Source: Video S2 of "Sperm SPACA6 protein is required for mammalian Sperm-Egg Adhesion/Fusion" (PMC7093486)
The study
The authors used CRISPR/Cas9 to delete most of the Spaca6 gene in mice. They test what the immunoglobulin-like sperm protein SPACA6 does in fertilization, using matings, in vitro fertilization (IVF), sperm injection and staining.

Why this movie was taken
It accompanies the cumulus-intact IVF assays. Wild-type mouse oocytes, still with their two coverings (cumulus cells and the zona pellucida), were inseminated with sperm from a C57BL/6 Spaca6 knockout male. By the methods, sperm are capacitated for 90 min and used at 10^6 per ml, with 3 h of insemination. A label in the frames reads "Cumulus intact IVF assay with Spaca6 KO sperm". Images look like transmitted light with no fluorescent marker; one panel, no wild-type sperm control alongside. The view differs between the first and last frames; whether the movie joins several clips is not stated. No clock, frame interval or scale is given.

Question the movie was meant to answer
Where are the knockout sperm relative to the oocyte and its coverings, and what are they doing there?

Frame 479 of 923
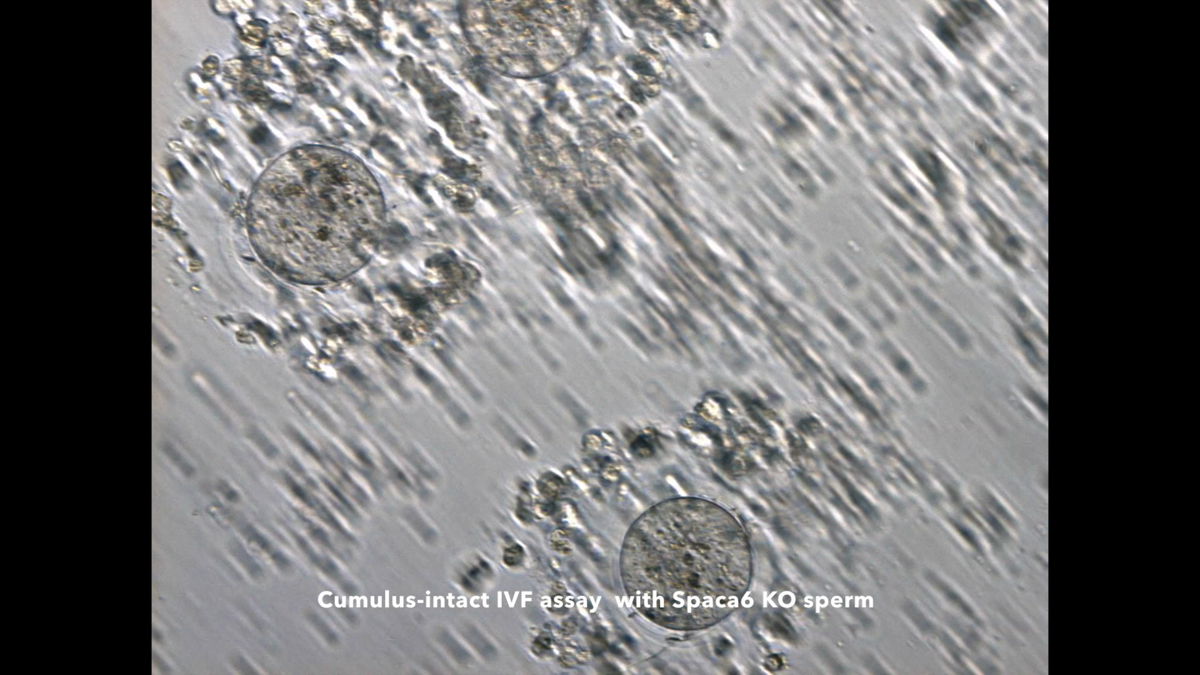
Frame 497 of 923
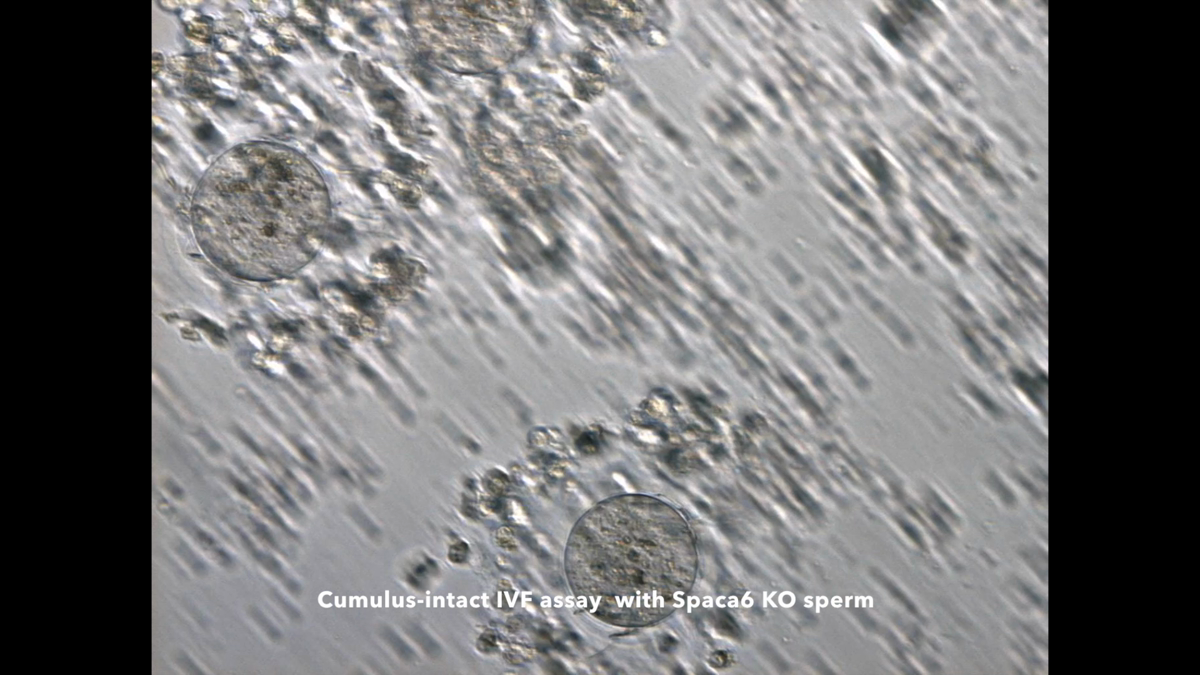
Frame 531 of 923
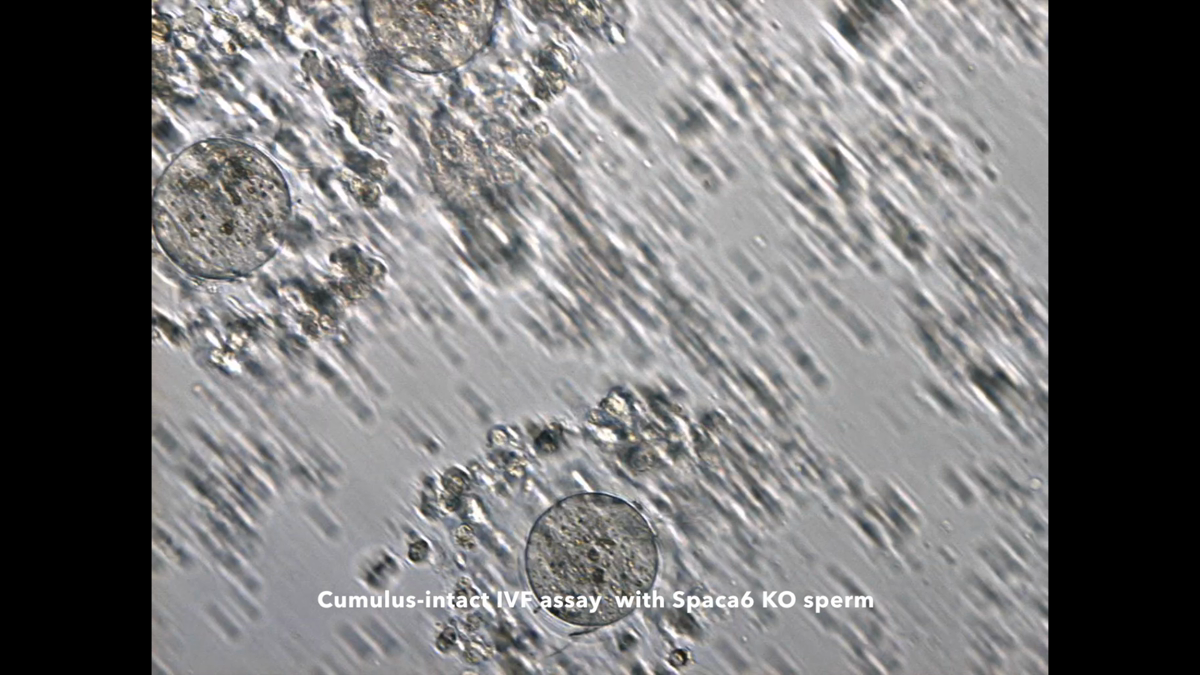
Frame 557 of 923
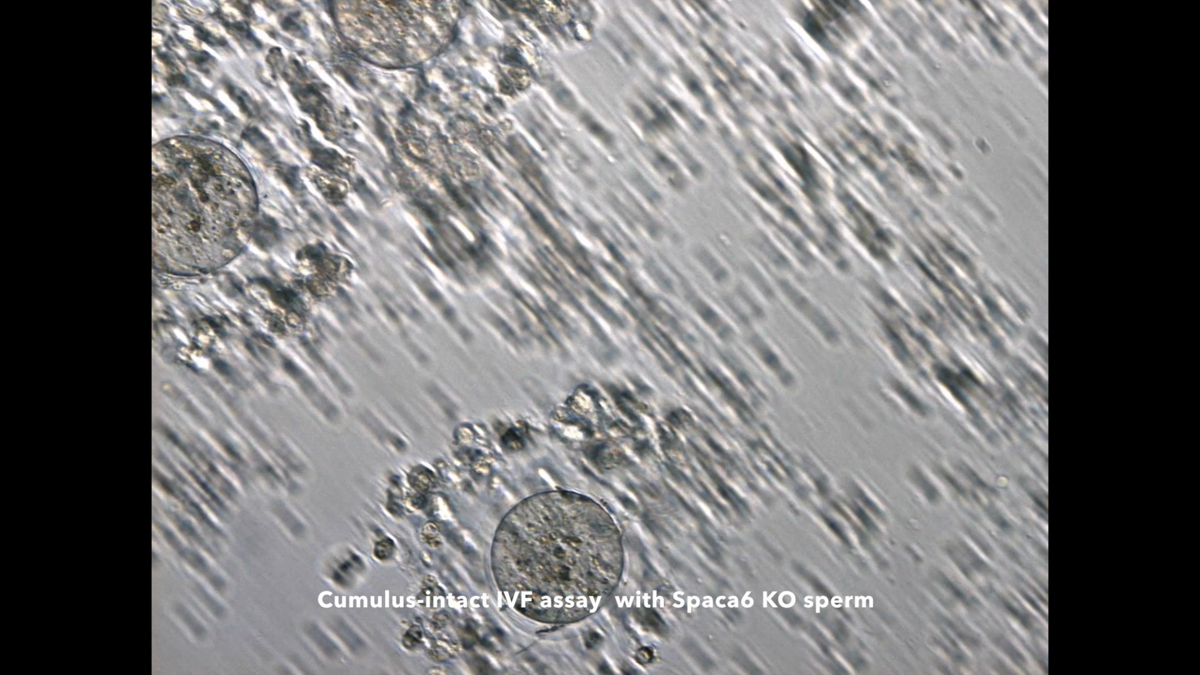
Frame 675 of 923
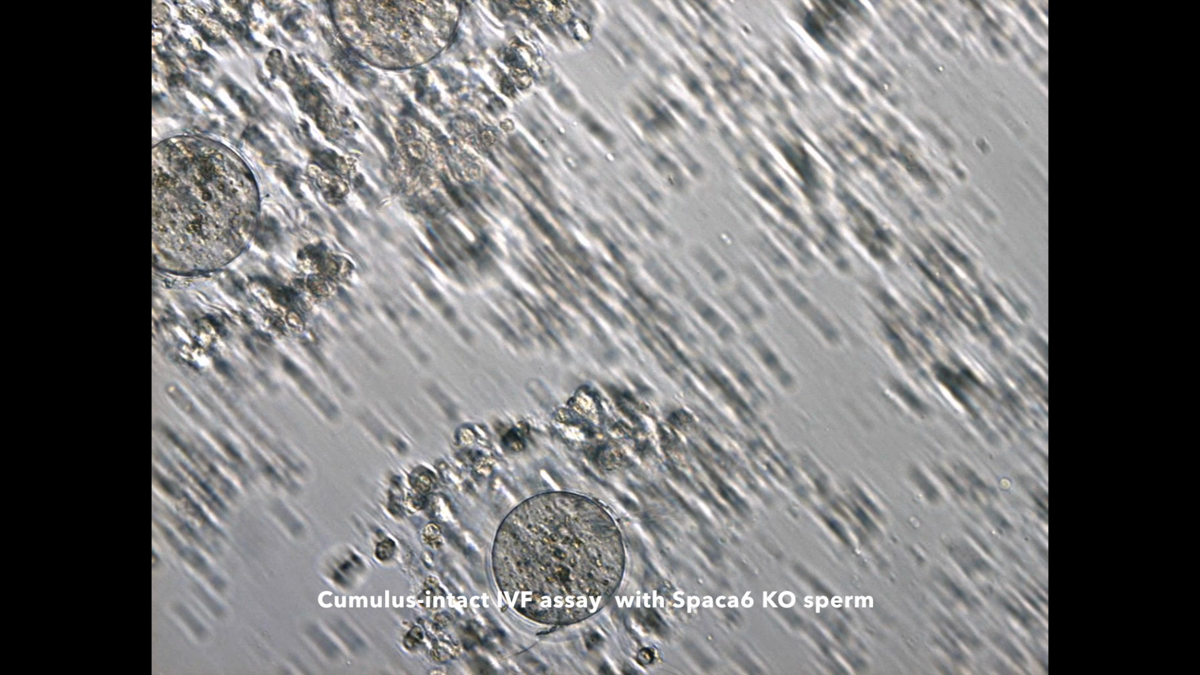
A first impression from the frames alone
A tail-anchored sperm rocks its head on the egg membrane in regular cycles without stopping. Seen: the inner end of the rod alternates between reaching obliquely to the membrane and lying flat with a gap, in cycles of roughly 30-40 frames, while the outer line, egg granules and cumulus stay in place. Known: in wild-type mouse sperm such movements are driven by a tail held in the zona and stop at fusion (PMC12894720). Inference: this sperm has probably not fused. Repeated opening of the gap also argues against firm, lasting adhesion of the whole head, but a small attached point would look the same. Playback speed is unknown.

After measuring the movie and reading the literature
Stuck knockout sperm beats beside the egg
One sperm lacking SPACA6 bends rhythmically in the gap around one egg and is never seen to stop, but the part that moves most may be its tail behind a head that stays in place, not a head rocking on the egg surface.

One sperm on one egg bends repeatedly in this movie, and the bending is real. With repeated frames removed and the stage still, its middle swings 4 pixels against background jitter of 0.13-0.28 pixels. Cycles last 23-41 file frames, about ten camera frames, over seven troughs in frames 500-750; two or three weaker ones follow in 813-923. It is never seen to stop, though panning blurs some stretches. Playback speed is unknown and a faster, undersampled beat is possible.

Which end is the head cannot be tested here: no dye, no closer view, no wild-type zona-intact control. The first reader took the mobile inner end for the head and a line beyond the rim for its tail. I favour the reverse, at about 60%. The dark outer rod has the length of a mouse sperm head and moves less than the segment beyond it. Motion in step with the cycle continues past that segment along the egg surface, 2.8 times stronger than on the mirror side, and single frames show thin pale loops there. The outer line shows no coupling to the cycle and no visible join to the rod. In Video S1, one sperm of the same genotype shows a dark head in the gap with a flagellum bending from its end against the membrane.

Several measurements go against this. The mobile segment is no thinner than the rod. The rod itself moves weakly in step. The S1 head is not still: grey levels vary more in its box than in the flagellum's, and its centroid wobbles by 1.2-1.6 pixels. The mirror arc is also slightly above its null, and that null ignores autocorrelation. So the tail-held, wiping head, a described stage in wild-type fertilization, keeps about 30%.

That this sperm has not fused is very likely, but from the paper rather than the movie: knockout sperm fertilized 0 of 95 eggs in this assay, and beating stops around fusion. The argument against firm head adhesion is not supported, because the opening gap may lie under the tail.

The paper already reports and counts knockout sperm in this space and its legend says they swim there. An independent knockout shows the same accumulation with normal binding. The nearest paper, PMC12894720, describes unfused wild-type sperm beating in the same gap. What remains is the cycle timing and uncertain layout of one sperm: an ordinary example of the paper's own phenotype.

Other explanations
1. First reader: head at the inner end, tail held in the zona, head wiping or rocking on the membrane (about 30%). For: line beyond the rim ends near the rod and points roughly at it; segment no thinner than rod; a described stage in wild type (PMC12894720). Against: motion continues past the supposed head; outer line still and uncoupled. Needs: a head dye; not available.
2. Two overlapping sperm (about 9%). For: other sperm are in this egg's space. Against: hinge stays at the rod end in all windows.
3. Drift, focus, repeated frames or passive egg movement (about 1%). Against: jitter sd at most 0.28 px, amplitude 17 times background and 5.5 times egg interior, repeats removed.
4. Aliasing of a faster beat: not excluded; changes the frequency only. S1 beats are uncorrelated between successive camera frames.

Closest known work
Nearest: PMC12894720 (opened by passages): zona-intact wild-type mouse eggs; wiping, hopping and push-up head movements with the flagellum trapped in the zona, stopping at fusion; 27% of fertilizing sperm fuse after the flagellum fully enters; fully entered non-fertilizing sperm can beat vigorously or erratically and pivot. Same: beating in the PVS against the oolemma without fusion. Differs: wild type, timed, orientation known.
PMC4990900 (opened): zona-free; beating stops after 113 s on average, fusion within the next minute.
PMC7261011 (opened): independent Spaca6 KO; sperm accumulate in the PVS (movie not viewed), bind normally (8.4 vs 8.3 per egg), do not fuse.
PMC11560130 (opened): acrosome-reacted sperm move in the PVS; some stop within 20 min with midpiece contraction.
Left as new: only the cycle timing and layout of one KO sperm.

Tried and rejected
Whole-egg registration failed under the label; a label-free template was used, which matched poorly before about frame 479, so 379-431 rests on eye and a variation map. Phase map for wave direction: too coarse. Width as a head/tail test: inconclusive, leaning against my reading. 'Still head' in S1: not upheld by grey-level sd or centroid, so narrowed to 'stays in place, wobbling'. A second S1 sperm inspected shows no clear flagellum and is not counted. In frames 833-921 the spectral peak (26.6 frames) is blurred by jitter. No playback rate, so no Hz.

